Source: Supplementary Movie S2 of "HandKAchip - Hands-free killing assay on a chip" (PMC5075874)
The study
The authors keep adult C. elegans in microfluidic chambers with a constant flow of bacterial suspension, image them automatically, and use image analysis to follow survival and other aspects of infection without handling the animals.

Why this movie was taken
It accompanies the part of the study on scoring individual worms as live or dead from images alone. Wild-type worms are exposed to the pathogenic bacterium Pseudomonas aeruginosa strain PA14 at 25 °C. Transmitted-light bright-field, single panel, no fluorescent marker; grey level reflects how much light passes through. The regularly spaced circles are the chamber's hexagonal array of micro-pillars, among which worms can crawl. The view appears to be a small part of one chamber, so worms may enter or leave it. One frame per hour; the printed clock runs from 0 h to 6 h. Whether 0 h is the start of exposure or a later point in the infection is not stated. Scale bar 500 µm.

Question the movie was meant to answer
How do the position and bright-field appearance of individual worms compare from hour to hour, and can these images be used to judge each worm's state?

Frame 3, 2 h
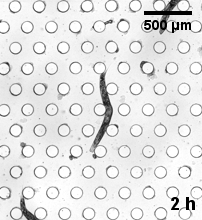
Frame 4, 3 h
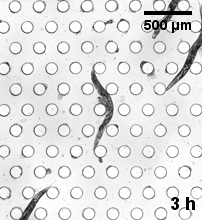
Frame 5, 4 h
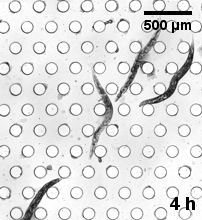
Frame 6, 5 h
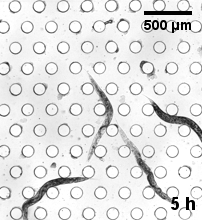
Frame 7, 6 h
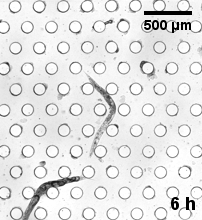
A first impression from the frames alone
Material is released at the pillar contact before the body clears, so mid-body rupture or internal hatching may precede or cause death. Seen: a streaky fan appears at 3 h on the inner side of the bend. The head half is much paler by 4 h. Most of the material is then gone, leaving a fragment that does not follow the body at 6 h. Established: the vulva is a mid-body weak point in a pressurised animal, and both vulval extrusion and internal hatching occur in stressed or old adults. Inference: release could drop internal pressure and start the decline, making this death partly mechanical or reproductive and not purely gut infection. The release lies exactly where the inner bend presses on a pillar, so the pillar could act as a fulcrum on a weakened vulva. Such deaths would be scored as killing by PA14 in an image-only assay. The order of events is clear only to the hour.

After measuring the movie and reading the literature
Dying worm spills mid-body material before fading
In a chip that scores infected worms as dead when they turn pale, one worm put out a streaky tuft of tissue or offspring at mid-body an hour before most of it faded, and 1 of 9 followable deaths in a companion movie looks similar; whether this causes death was not tested.

The decisive tests cannot be made here: there are no sterile worms, no harmless-bacteria or pillar-free movies, and only one frame an hour. Cause and mechanism therefore remain untested.

What the first reader saw is real, in one worm. At 3 h a tuft of parallel streaks projects from its mid-body, inside the bend and against a pillar. It is far darker than background, absent an hour earlier, and not explained by drift or brightness. By 6 h a crumb of a few pixels stays put while the body has moved away.

The order holds with a correction. Worm plus tuft is as dark at 3 h as at 2 h, then loses 23% in the next hour, so release is recorded before most of the clearing. But a mid-body patch is already pale at 2 h and the next segment pales in the release frame. Local damage may come first.

In the whole-chamber movie S1, 9 deaths could be followed from dark to pale. One, worm F, has a similar tuft inside its mid-body bend at f53, and a pale worm lies next to that place at f54; that these are the same animal is inferred. Two more show a mid-body lump or plug only at or after paling. Six show no mid-body release before or at paling. Release before clearing is thus not the usual route. Free larvae lie beside paling adults in three frames, but their mothers are unknown.

My reading is terminal extrusion of reproductive or gut contents, perhaps through the vulva. Emerging larvae are a serious rival, since no sterilisation is described and eggs are visible in Fig 4C. A trapped clump is less likely but not excluded. The pillar-fulcrum idea is unsupported: contact is expected by chance, F's tuft lies between pillars, and a comparable chip had fewer vulval failures with pillars.

The source paper mentions none of this; it scores death from opacity and attributes it to gut infection. Figs 1, 2 and 4 and the supplementary text were checked; Figs 3 and 5 were not opened. The phenomena are familiar: the nearest paper, NemaLife, reports vulval expulsion and bagging in a pillar chip, and related assays censor bursting worms. What is new is only the hourly order, in one worm and probably a second. It is a modest warning for opacity-only scoring, and needs sterile worms, harmless bacteria and faster imaging.

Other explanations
1. Internal hatching with larvae emerging (about 25%). FOR: thin parallel streaks; S1 free larvae 29-41 px long, roughly 350-500 µm if the pillar pitch is the same in both movies (20.6 and 24 px); eggs in Fig 4C. AGAINST: S2 streaks are only ~100 µm, no whole larva is seen in S2, and S1 larvae cannot be assigned to a mother.
2. Debris or bacterial clump caught between worm and pillar (about 15%). FOR: small pellets move in the same field and the last fragment is by the pillar. AGAINST: streaks are continuous with the body, absent at 2 h, and a similar tuft is seen on worm F.
3. Overlapping small animal or a cuticle fold (about 5%). AGAINST: the fragment stays when the body leaves.
The next two concern cause and are not exclusive with the above.
4. Pillar as fulcrum: untested. FOR: contact in S2. AGAINST: pillars are everywhere, so contact by chance is expected; F's tuft lies between two pillars rather than pressed on one; a pillar chip had fewer vulval-integrity failures than the pillar-free chip (PMC7530743).
5. Release as a leak from an animal already dying or dead: fits A and B, and is not excluded for S2 or F, because a worm may die before it pales.

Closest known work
Nearest: PMC7530743 (NemaLife; opened, passages read): a pillar chip for ageing worms, reporting vulval-integrity failure with expulsion of intestinal fluid or tissue, and occasional bagging that kills mothers; matricides scored as unaccounted. Same: mid-body expulsion and bagging in a microfluidic chip. Differs: ageing on food, failures worse without pillars, no hourly order of expulsion and clearing.
PMC2895663 (opened, passages read): C. elegans with P. aeruginosa and S. aureus; bursting-vulva deaths censored in S. aureus and lifespan assays (not stated for the P. aeruginosa assay); suggests internal hatching may explain a S. aureus hemolysin effect seen only in fertile worms. Differs: plates, no time-lapse of release.
PMC13340241 (opened, passages read): internal hatching from commensals, citing about 59% early-adult induction by pathogens. Differs: no death imaging.
PMC10987095 (abstract only): egg retention and internal hatching in wild strains.
Left as new: only the hourly order, release recorded before most of the opacity loss, in one S2 worm and probably one S1 worm on PA14.

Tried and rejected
Drift, focus or display change as the source of the fan: rejected. S1 as the source of the S2 field, which would make F the same worm: best template score 0.66 at scattered, inconsistent places; no positive control was run, so independence of F is likely but not proven. Automatic search for thin objects in S1: 390 hits, mostly debris and dead worms, not usable as a larva count. Event list of still worms used only to choose crops; several crops were duplicates or not deaths, leaving 9 distinct deaths with a dark frame before paling. By-eye survey of 185 S1 crops of dark or intermediate worms, f41-58: only F shows an isolated S2-like fan; frayed outlines at f43 and f46 are worms touching. This survey was not blind, repeats the same worms over hours, and S1 is coarser (about 12 µm/px), so misses are likely and 1 of 9 is not a rate. A small lump beside worm C at f50, hours after paling began, is not counted as release. Body length rising from 845 to about 975 µm rests on hand-set ends and was not used.

